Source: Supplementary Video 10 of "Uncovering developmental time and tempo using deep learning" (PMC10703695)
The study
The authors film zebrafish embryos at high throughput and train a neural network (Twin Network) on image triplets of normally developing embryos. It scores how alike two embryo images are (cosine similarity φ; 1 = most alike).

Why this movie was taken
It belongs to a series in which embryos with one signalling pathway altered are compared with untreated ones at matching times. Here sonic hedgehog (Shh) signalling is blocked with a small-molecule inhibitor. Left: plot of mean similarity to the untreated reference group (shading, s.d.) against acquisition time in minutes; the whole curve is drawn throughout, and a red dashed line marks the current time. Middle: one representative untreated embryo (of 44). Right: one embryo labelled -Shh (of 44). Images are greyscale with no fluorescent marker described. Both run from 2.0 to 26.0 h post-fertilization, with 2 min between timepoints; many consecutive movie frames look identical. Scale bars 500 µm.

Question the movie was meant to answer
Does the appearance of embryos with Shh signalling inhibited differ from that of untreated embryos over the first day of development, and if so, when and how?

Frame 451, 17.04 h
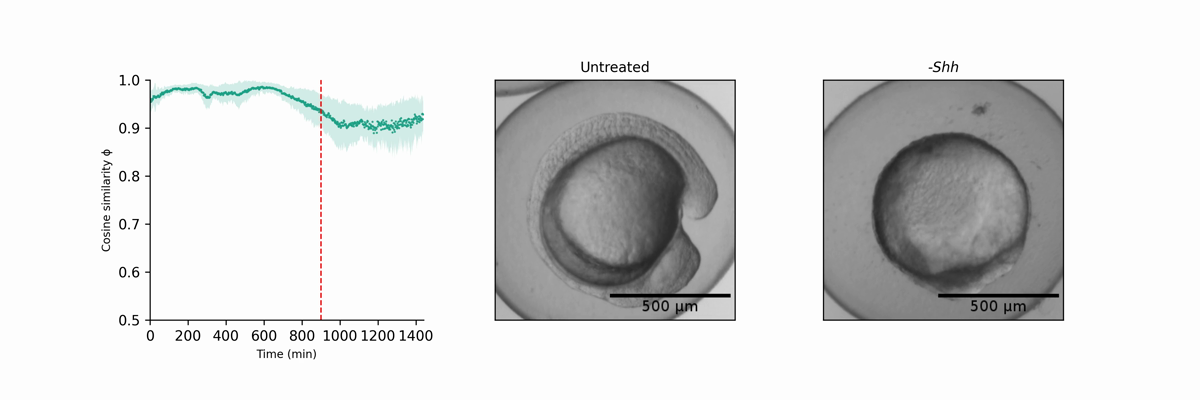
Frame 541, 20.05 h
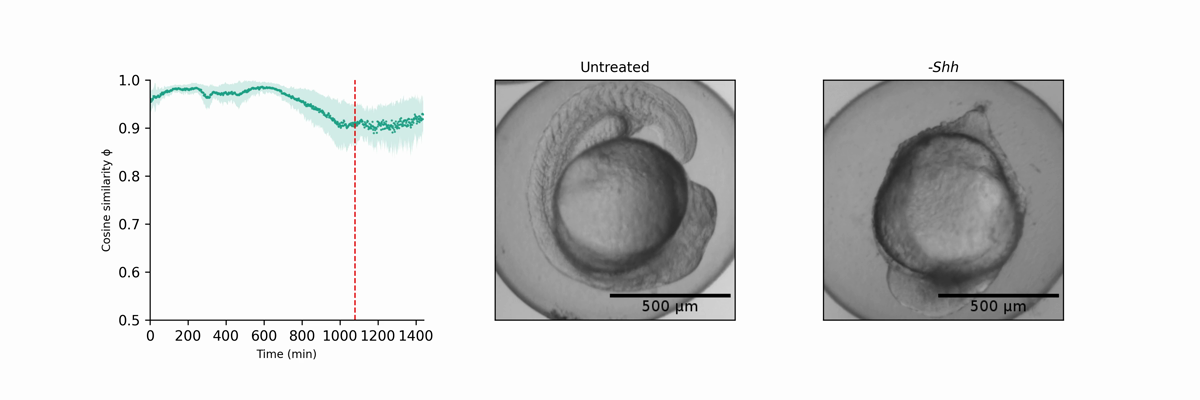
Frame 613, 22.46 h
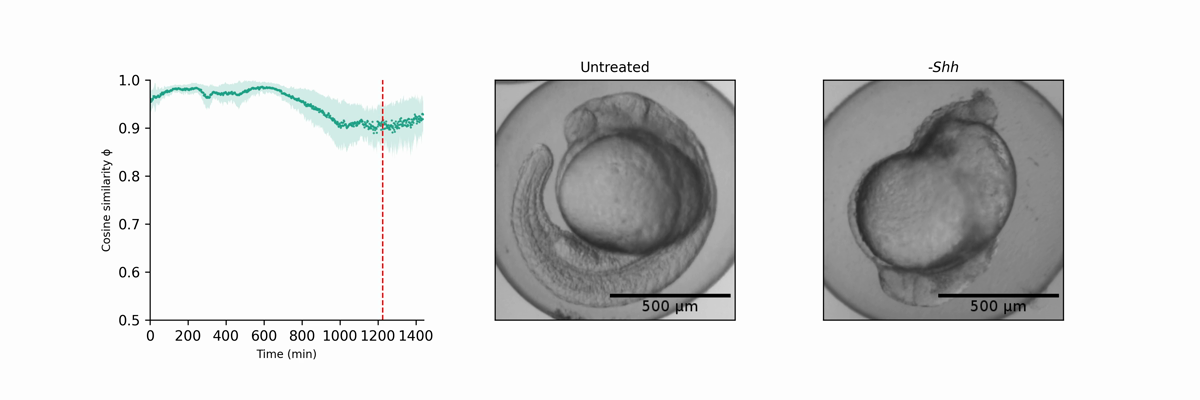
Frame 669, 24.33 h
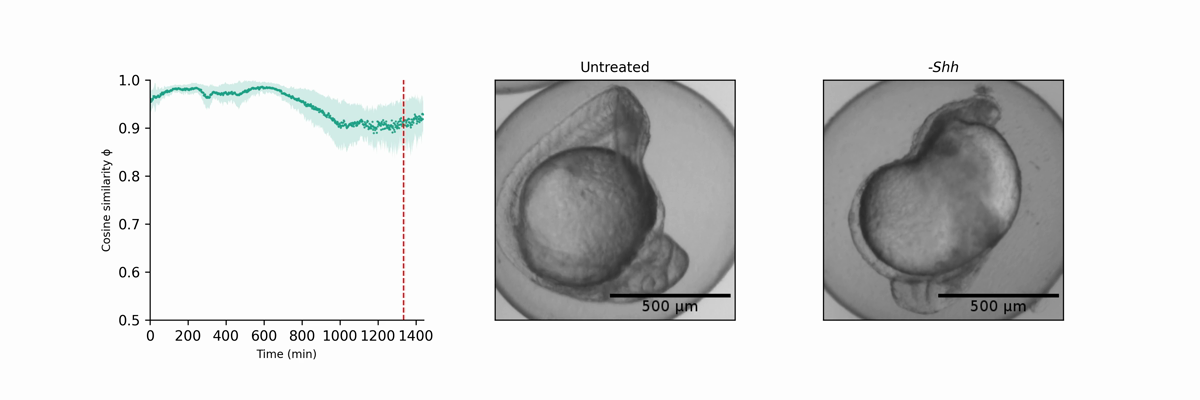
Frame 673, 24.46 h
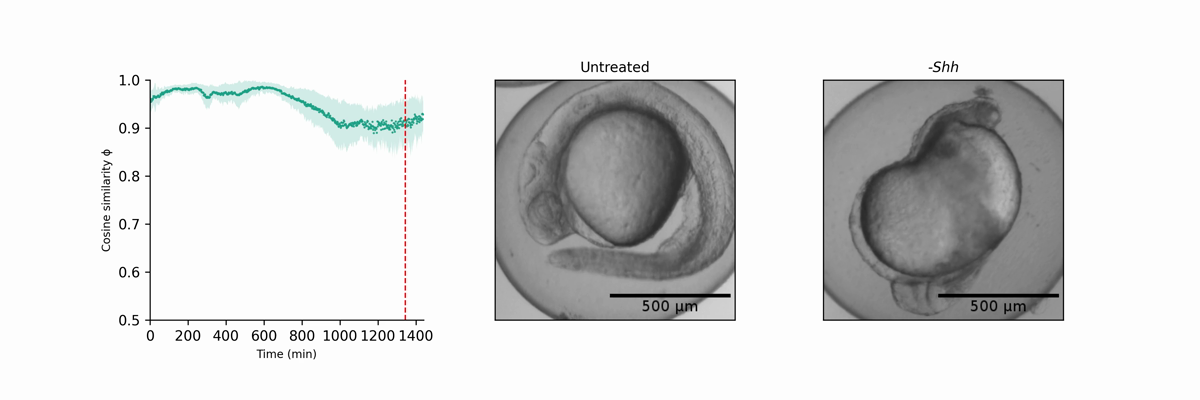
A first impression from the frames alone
A transverse line becomes a constriction that splits the yolk into two broad lobes within about an hour. Seen: at 19.8 h the yolk is near-round. A line crosses it near the presumed tail by 20.05-20.48 h. By 21.19 h the flank is deeply notched at one end of that line, and the notch persists to 26 h. The untreated yolk extension began about 3 h earlier and narrowed to a slim cylinder. Established: Hedgehog loss is not usually described as splitting the yolk, whereas short-axis or tissue-band constriction phenotypes can deform it. Inference: a short axis may be pulling the flank in like a bowstring. Alternatively the posterior lobe is a late, wide yolk extension that surrounding tissue never squeezed thin. Which of these applies decides whether this is delay, failed axis extension or off-target mechanics.

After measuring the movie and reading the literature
Furrow turns one embryo's yolk kidney-shaped
In the one Hedgehog-inhibited zebrafish embryo shown, a furrow crosses the round yolk and leaves it kidney-shaped within about an hour; by eye, some yolk furrow or indentation also appears in embryos given other treatments, so it is probably tied to a short, poorly extended body axis, but the cause was not tested.

The cause of this event could not be tested: the movie gives one Shh-inhibited embryo, one focal view and no tissue marker. What follows is a description and a most likely reading.

A zebrafish yolk is a deformable ball on which the body axis lies. Normally the axis lengthens around it and the posterior yolk narrows into a thin extension. Here the yolk folds instead. Up to 19.65 h there is only background contrast where the line will appear; it is visible by about 19.9 h and strongest near 20.65 h. The outline goes from near-round (aspect ratio 1.01 at 20.05 h) to elongated (1.41 at 21.39 h). A notch grows from under 10 µm to 31-38 µm within an hour, then to about 50 µm, and lasts to the end. The yolk becomes kidney-shaped; it does not split. Some of the change may be the embryo turning: the right-hand edge recedes, image flow is uneven, and projected area first falls and then rises about 15%. None of these measures the turn.

By eye, a line or indentation appears in 4 of 5 other treatment movies: FGF, PCP, Nodal and, briefly at 14-16 h, milder BMP inhibition. Only the FGF embryo approaches the same elongation (peak 1.39), and it relaxes to 1.16, whereas the Shh yolk stays elongated. PCP and Nodal outlines match poorly. The untreated embryo shows no two-lobed yolk, though the automatic outline measure is not clean on it. These single embryos show that yolk furrows are not peculiar to Shh inhibition; they do not show a shared mechanism.

The best reading, about even odds, is a short axis lying in a groove. A diffuse dark band later joins the notch towards the head along the line's course, which fits the first reader's bowstring as geometry. Tension is untested. A late wide yolk extension remains possible because dorsal and ventral are unsure. The tail tip also meets a debris speck just before the line appears, and later the speck moves with it; pinning or turning by that contact is unlikely but not excluded.

The source paper gives only grouped similarity in Fig. 4f. The nearest opened paper is EmbryoNet, the source of the images, which describes -Shh by somite defects and cyclopia; its figures and videos were not viewable. Def6 morphants share a short axis. What is left as new is one timed description, so I score it low.

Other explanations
1) Late, wide yolk extension not squeezed thin (about 20%). For: the untreated yolk narrows posteriorly at about 17-18 h, and the Nodal embryo forms a broad posterior bulge with a concavity at 22-26 h. Against: the second Shh lobe is nearly as wide as the first and does not narrow by eye over 5 h. Not excluded, because dorsal and ventral could not be identified with certainty. 2) Mainly a change of view of an existing groove (about 18%). For: line precedes profile notch, right edge recedes, flow is asymmetric, projected area rises about 15% after 20.7 h. Against: neither line nor notch before about 19.7 h, line strengthens before most of the flow asymmetry, aspect ratio then stable; these do not exclude a groove hidden by orientation. 3) Tail contact with debris pins or turns the embryo (about 8% as main cause). For: the tail tip meets a speck at about f531, just before the line at f535; the speck had moved at most 2 px relative to background marks from f401 to f581. It then shifts outward by roughly 9-17 px between f611 and f661, with the tail tip against it, so the contact is probably mechanical or adhesive. Matches after f661 are scattered and poor. Against: the large shift follows the main shape change. Whether the other embryos had a similar contact was not tested; debris also lies near or against the PCP embryo. 4) Off-target drug effect or a failing embryo: cannot be tested here; it concerns why the axis is short and is compatible with the main reading. That severe axis shortening is unusual for Hedgehog loss is established knowledge.

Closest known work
Nearest opened paper: PMC10250202 (EmbryoNet; passages only), the origin of these images. Same: Shh loss by cyclopamine from the 4-cell stage or gli3R mRNA; PCP by vangl2 morpholino; describes -Shh as mispatterned somites and cyclopia, -PCP as a short, wide axis. Differs: no yolk furrow in the passages read; its figures and videos could not be viewed here and may show it. PMC3198796 (Def6; opened): morphants fail to extend round the yolk and have a short axis; different pathway, no two-lobed yolk in the passages read. PMC2198918 (Rbp4; opened): Hedgehog negatively regulates rbp4 in the yolk syncytial layer, and rbp4 knockdown shortens or abolishes the yolk extension; relevant to rival 1, but no two-lobed yolk and the sign does not predict this case simply. PMC5773182 (Yap1/Wwtr1; searched): no match for yolk extension. PMC8327291: abstract only, notochord and axis elongation. No opened paper reports yolk lobing; that short-axis embryos can deform the yolk is established knowledge here, not a citation. Left as new: only the timed description of the fold in one Shh-inhibited embryo.

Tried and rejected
Frozen or spliced frames: no two successive kept frames from f501 to f619 are identical (mean difference 1.18-10.93 grey levels); the larger steps include panel shifts, and the shape change spans many frames. Full-outline notch depth: rejected as a cross-movie measure because the scale bar and crossing lines distort it; even the untreated embryo gave 11.7 px at f701 and an aspect ratio up to 1.27, so its negative control is not clean. Row tracking of the line at y = 108-118: at 20.05-20.65 h it sits at x = 178-181 and probably picked the rim. Optical flow: kept only as weak evidence because of false background motion. Debris contact as sole cause: unlikely but not excluded. Not run: the corner-notch measure on other movies, a band-position measurement, the debris-contact check in other embryos. Searches on yolk extension, short axis, cyclopamine and Hedgehog found no report of this yolk shape.

